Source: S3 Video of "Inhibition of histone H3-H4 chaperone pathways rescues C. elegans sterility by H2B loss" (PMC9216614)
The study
The authors delete histone H2B genes that are expressed in the C. elegans germline and early embryo, combine these deletions with mutations in other genes, and examine fertility, chromatin and cell division.

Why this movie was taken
It follows oocyte meiosis in living, anaesthetised worms, imaged in utero. The strain is a quadruple mutant: three of the four germline H2B genes are knocked out (H2B 3KO), and unc-85, which encodes an Asf1-family H3-H4 chaperone, carries the cas1100 allele (glycine 111 to arginine). Wild type and H2B 3KO alone are shown in a separate movie. Green is GFP::tubulin (microtubules, including the spindle); magenta is mCherry-tagged histone H3 (HIS-72; chromosomes and nuclei). Single panel, spinning disk confocal, one frame per minute. The printed clock runs from 0 to 19 min, with time zero at metaphase I. No scale bar is shown in the frames.

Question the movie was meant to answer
How do the spindle and chromosomes behave over time during oocyte meiosis in this quadruple mutant?

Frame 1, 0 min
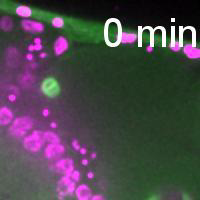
The oocyte has just entered the uterus and holds a compact metaphase I spindle, the system under test. *C. elegans* oocytes normally build this spindle without centrosomes. Microtubules gather around six bivalents, motors and crosslinkers shape two poles, and lateral microtubule bundles run along the chromosomes. The spindle then shortens, turns perpendicular to the cortex and separates homologues; half go into a first polar body, and meiosis II repeats this with sister chromatids. All of it relies on properly packed chromatin. Here three of four germline H2B genes are gone and the H3-H4 chaperone UNC-85 carries G111R, so the movie asks whether chromosomes still align, separate and leave the egg.

GFP::tubulin is concentrated in one rounded body, with a bright diagonal band between darker slots. The slots are probably where chromosomes exclude microtubules, but HIS-72 is barely distinguishable there, so I cannot count bivalents or judge their alignment. No separation is evident, which fits the authors' time zero. The roundness could reflect a short spindle or one viewed obliquely. The small, compact HIS-72 spots nearby are probably sperm nuclei, and the row of larger, textured nuclei probably belongs to the adjacent germline; the brightest nuclei along the edge are somatic. The rest of the oocyte contains only diffuse tubulin.

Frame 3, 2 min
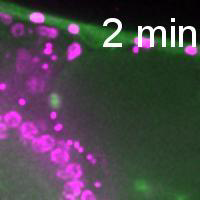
The spindle is leaving its metaphase I form and shrinking, as expected at the approach to anaphase I. Its GFP::tubulin body loses width first, from almost round to an oval at 1 min (about 1.5 times longer than wide), and by 2 min it is smaller still. Total spindle tubulin falls to about a quarter of the starting value, and the sharp band between dark slots is lost. In normal *C. elegans* oocytes, activation of the anaphase-promoting complex triggers spindle shortening, rotation and loss of polar microtubules before homologues part. The oval lies along the egg's edge, but this need not be the pole-to-pole axis: in wild-type tomograms the early anaphase spindle is shorter (3.1 µm) than it is wide (4.3 µm) (PMC8225387). Some sperm nuclei nearby shift in and out of view, so defocus could add to the dimming, but it does not easily explain the ordered change in shape. HIS-72 does not yet show clearly separated chromosome sets, so neither segregation nor failure can be claimed.

Far from the spindle, two tubulin foci flank a round area with faint HIS-72 at 0 and 1 min. This is probably a nucleus with its centrosomes in a neighbouring embryo, because oocyte meiosis normally lacks centrosomes. Only the foci remain at 2 min, so that nucleus may be entering mitosis.

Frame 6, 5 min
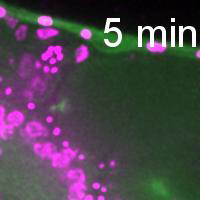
The oocyte is in anaphase I, and two chromosome sets can now be made out. The GFP::tubulin body goes from an oval along the egg's edge at 2 min, to a square at 3 min, to a body drawn out across that edge at 4 min, when faint HIS-72 peaks lie on its outer and inner sides with a dip at the tubulin maximum between them. By 5 min the sets are slightly farther apart, about two-thirds of the metaphase I spindle's diameter: the outer one sits with a small tubulin spot, the inner one just beyond a broader fan of tubulin.

In normal *C. elegans* oocytes, central-spindle microtubules between separating homologues push them apart (PMC5684144), which fits tubulin stretched between two sets. The change from wide to square to elongated can come from a spindle that has already turned, then shortens and re-extends, so it does not by itself show when rotation occurred. The signal is too weak to count chromosomes or exclude a thin bridge or laggard, so separation is supported but its accuracy is not. The midzone's fan shape is lopsided, but that alone does not make it abnormal.

The growing cluster of compact HIS-72 spots is probably sperm nuclei shifting into view, not oocyte chromosomes.

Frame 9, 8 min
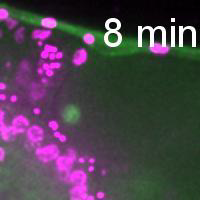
The oocyte leaves anaphase I and assembles its meiosis II spindle. At 6 min a larger GFP::tubulin patch lies on the egg-interior side, with weak HIS-72 toward its inner face, while the outer set is cut off as a small spot carrying both tubulin and HIS-72. By 7 min that outer spot is almost gone. The inner patch brightens around a weak central HIS-72 focus, and by 8 min it has rounded into a compact ball with well over twice the tubulin of 6 min. Normally, midzone microtubules disassemble after anaphase I, and new ones gather around the chromosomes kept in the egg, again without centrosomes. This rebuilding shows that the mutant's cell cycle advances and that its retained chromosomes can still support microtubule assembly.

The outer spot is probably chromatin on its way to a first polar body, with some microtubules still attached. A brighter HIS-72 streak beside it at 6 min is much stronger than either chromosome set was at 5 min and is seen only once, so it may be a defocused sperm nucleus. No membrane is labelled, so extrusion is not shown. HIS-72 is no longer a clear focus within the ball at 8 min, and poles are not evident, so neither alignment nor chromosome number can be judged.

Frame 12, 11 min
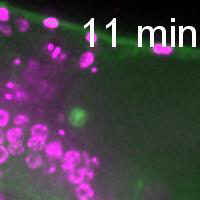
The oocyte is holding its meiosis II spindle and begins to compact it. GFP::tubulin stays in one rounded body from 8 to 10 min, with nearly constant total signal. At 11 min the body is brighter but covers about a quarter less area than at 8 to 10 min, so the total is unchanged: the microtubules look more concentrated, not more numerous. A denser streak lies inside. In normal *C. elegans* oocytes, acentrosomal microtubules gather around the chromosomes at this stage and are sorted into bundles and two poles, so the inner density may mark bundling, though better focus could also sharpen it. No elongation or paired poles appear, so anaphase II has not visibly begun; the round outline could be an end-on spindle or one that has not become bipolar.

A faint HIS-72 spot lies just outside the spindle, toward the egg's edge, at 11 min. It is on the side where the outer chromosome set was left after anaphase I, which favours first polar body chromatin, but a defocused sperm nucleus remains possible. Chromosomes within the spindle remain unresolved, so alignment cannot be judged.

Far from the spindle, a small tubulin focus at 10 and 11 min sits beside a round area with weak HIS-72, so it is probably a centrosome next to a nucleus in a neighbouring embryo.

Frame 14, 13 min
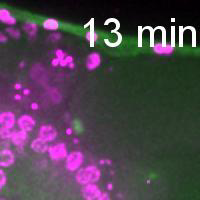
The oocyte's meiosis II spindle is shrinking, as it did at the approach to anaphase I. GFP::tubulin goes from a bright round body at 11 min to a narrower oval lying along the egg's edge at 12 min, then to a smaller, dimmer remnant by 13 min, when total spindle tubulin is about 40% of its 11 min value. The spindle also comes closer to that edge, where a second polar body would form. In normal oocytes, renewed anaphase-promoting complex activity drives microtubule loss, shortening and rotation before sister chromatids part. Width is again lost before overall size, so the mutant repeats the order of its first division. Defocus could add to the dimming, and I see neither a stretched midzone nor two HIS-72 sets, so anaphase II is unproven.

The faint HIS-72 spot outside the spindle persists through all three minutes, which strengthens the first polar body reading, though a defocused nucleus remains possible.

The distant tubulin focus still fits a centrosome in the neighbouring embryo. A tiny sharp speck beside it at 13 min is equally bright in both markers and lasts one frame, unlike any sperm nucleus here, so it is probably detector noise and not chromatin.

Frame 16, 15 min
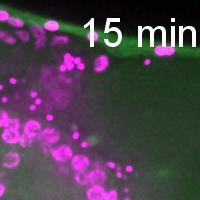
The oocyte has probably entered anaphase II, but this division is less clearly seen than the first. GFP::tubulin forms an oval along the egg's edge at 13 min, a dimmer and squarer patch at 14 min, and by 15 min a small kite-shaped body. The change from oval to squarer repeats 2 to 3 min, as expected when the spindle shortens. A stretch across the egg's edge like that at 4 to 5 min is not evident: the 15 min body is barely longer than wide, against about twice as long at 5 min, while its total tubulin has more than halved since 13 min. In normal oocytes, microtubules between the chromatids push them apart at this stage, and the midzone could be short, tilted or partly out of focus here. A sperm nucleus overlaps the outer side at 15 min, and HIS-72 resolves neither two sets nor a bridge, so sister separation remains unproven.

The faint spot at the egg's edge carries tubulin together with HIS-72 by 15 min, unlike the nearby sperm nuclei. That favours a first polar body, though overlap with out-of-focus tissue is possible.

The distant tubulin focus is still compact at 14 min and becomes diffuse by 15 min, probably as the neighbouring embryo's centrosome changes or leaves focus.

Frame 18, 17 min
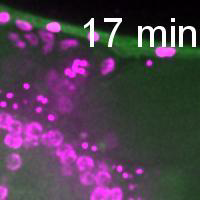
The oocyte is finishing meiosis II and dismantling its last spindle. GFP::tubulin shrinks from the small body at 15 min to a streak at 16 min and a barely visible remnant at 17 min. After the first anaphase, a new tubulin patch appeared on the egg-interior side within a minute; this time none does, which fits exit from meiosis rather than another round of spindle assembly, although defocus could add to the fading.

A very faint HIS-72 band lies on the interior side of the remnant at 16 min, and by 17 min it is a diffuse, rounded haze at a similar distance, about as far away as the two sets were apart in anaphase I. Chromatin lying apart from the old midzone is what anaphase II should leave inside the egg. In normal embryos, these chromatids decondense and a nuclear envelope forms around them, making the female pronucleus, so the haze is probably its start. An out-of-focus nucleus is less likely because the signal appears in two successive frames and strengthens.

The spot at the egg's edge is still present, consistent with a first polar body. The outer chromatids are hidden among sperm nuclei and no second polar body is identifiable, so complete sister separation remains unproven.

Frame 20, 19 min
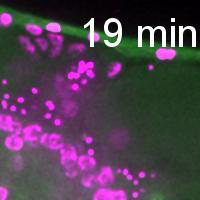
The egg has probably left meiosis and is forming its female pronucleus. The last GFP::tubulin remnant is gone by 18 min, and no new spindle replaces it. The HIS-72 haze just interior to it becomes a brighter, distinct round body at 18 min; at 19 min it is about the same size, smoother and slightly dimmer. Its appearance and growth where the inner chromatids should lie, in step with spindle loss, favour a pronucleus over an out-of-focus neighbour. In *C. elegans*, maternal HIS-72 is imported into both pronuclei as soon as their envelopes form (PMC1484599), while chromatin decondenses and the nucleus swells, which would explain the even signal. So the mutant can probably still rebuild a nucleus; whether the pause in growth at 19 min is real or a shift in focus is open.

Only one such body is visible, with no obvious fragments, but that does not prove that chromatids separated correctly or show how many it contains. A dim HIS-72 spot near the lost remnant at 18 min could be second polar body chromatin, but it is not identifiable at 19 min. The putative first polar body is now barely distinguishable beside a bright, probably sperm, nucleus, so extrusion remains unconfirmed.

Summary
The oocyte runs two rounds of meiosis, normally an acentrosomal process in *C. elegans*, using spindles that assemble around chromosomes, shorten, and then re-form between separating sets. At 0 min GFP::tubulin marks a compact metaphase I spindle. It shrinks by 2 min and is drawn out across the egg's edge at 4–5 min, with faint HIS-72 sets on its outer and inner sides: anaphase I. A new microtubule patch appears on the egg-interior side at 6 min and rounds into the meiosis II spindle by 8 min. This keeps its total tubulin to 11 min, shrinks at 12–15 min and disappears by 18 min without replacement. HIS-72 appears faintly interior to the spindle remnant at 16 min and becomes a distinct round body by 18 min that is no larger at 19 min. This is probably the female pronucleus, as chromatin decondenses and the nucleus imports histones. The mutant's cell cycle, microtubule assembly and nuclear rebuilding therefore seem to work. Polar body extrusion is suggested but not confirmed.

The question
The movie answers the question partly. For the spindle, the answer is good: it shrinks, passes through anaphase I, is rebuilt and is lost again. Poles are never clear, and no anaphase II stretch is evident. For chromosomes, two sets are visible at 4–5 min, and the probable pronucleus apart from the last remnant (16–18 min) fits a second segregation. Alignment, thin bridges, laggards and chromosome number are not resolved. In the separate control movie, wild type follows nearly the same timetable: anaphase I at about 4–5 min, a new inner spindle by 7 min, tubulin almost gone at 16–17 min and a nucleus at about 18–19 min. H2B 3KO alone looks different: its chromatin forms adjoining, unequal masses that do not clear one another, spindle tubulin fades without a second spindle, and one large nucleus grows from about 11 min. The quadruple mutant thus resembles wild type, which suggests that the unc-85 allele largely relieves the H2B 3KO meiotic defect. With one oocyte of each, this shows neither how often that happens nor whether the eggs develop.

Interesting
1. HIS-72 is faint on the meiotic chromosomes here, as in wild type, but bright on those of H2B 3KO alone. Perhaps losing H2B leaves an excess of H3 on chromatin, and weakening an H3-H4 chaperone restores the balance. Low confidence: display scaling, focus and the number of chromosomes in view could differ between movies. Test by quantifying HIS-72 per DNA dye signal through full stacks in all three strains.

2. Microtubules rebuild on the inner side at 6 min while the outer remnant fades, and wild type does the same. The egg may favour assembly around retained chromosomes, with outer chromatin cut off from tubulin. Good confidence in the asymmetry, low in its cause. Test with faster stacks and membrane and chromosome markers.

3. Tubulin changes far from the oocyte spindle: two foci flank a round nucleus-like area at 0–1 min, an elongated patch lies there at 5 min, and a focus sits beside another such area at 10–12 min. This is probably a neighbouring embryo passing through a division, as a nucleus flanked by centrosomes is not expected in an egg still in meiosis. Moderate confidence, because no egg boundary is labelled. Test with eggshell and centrosome markers.

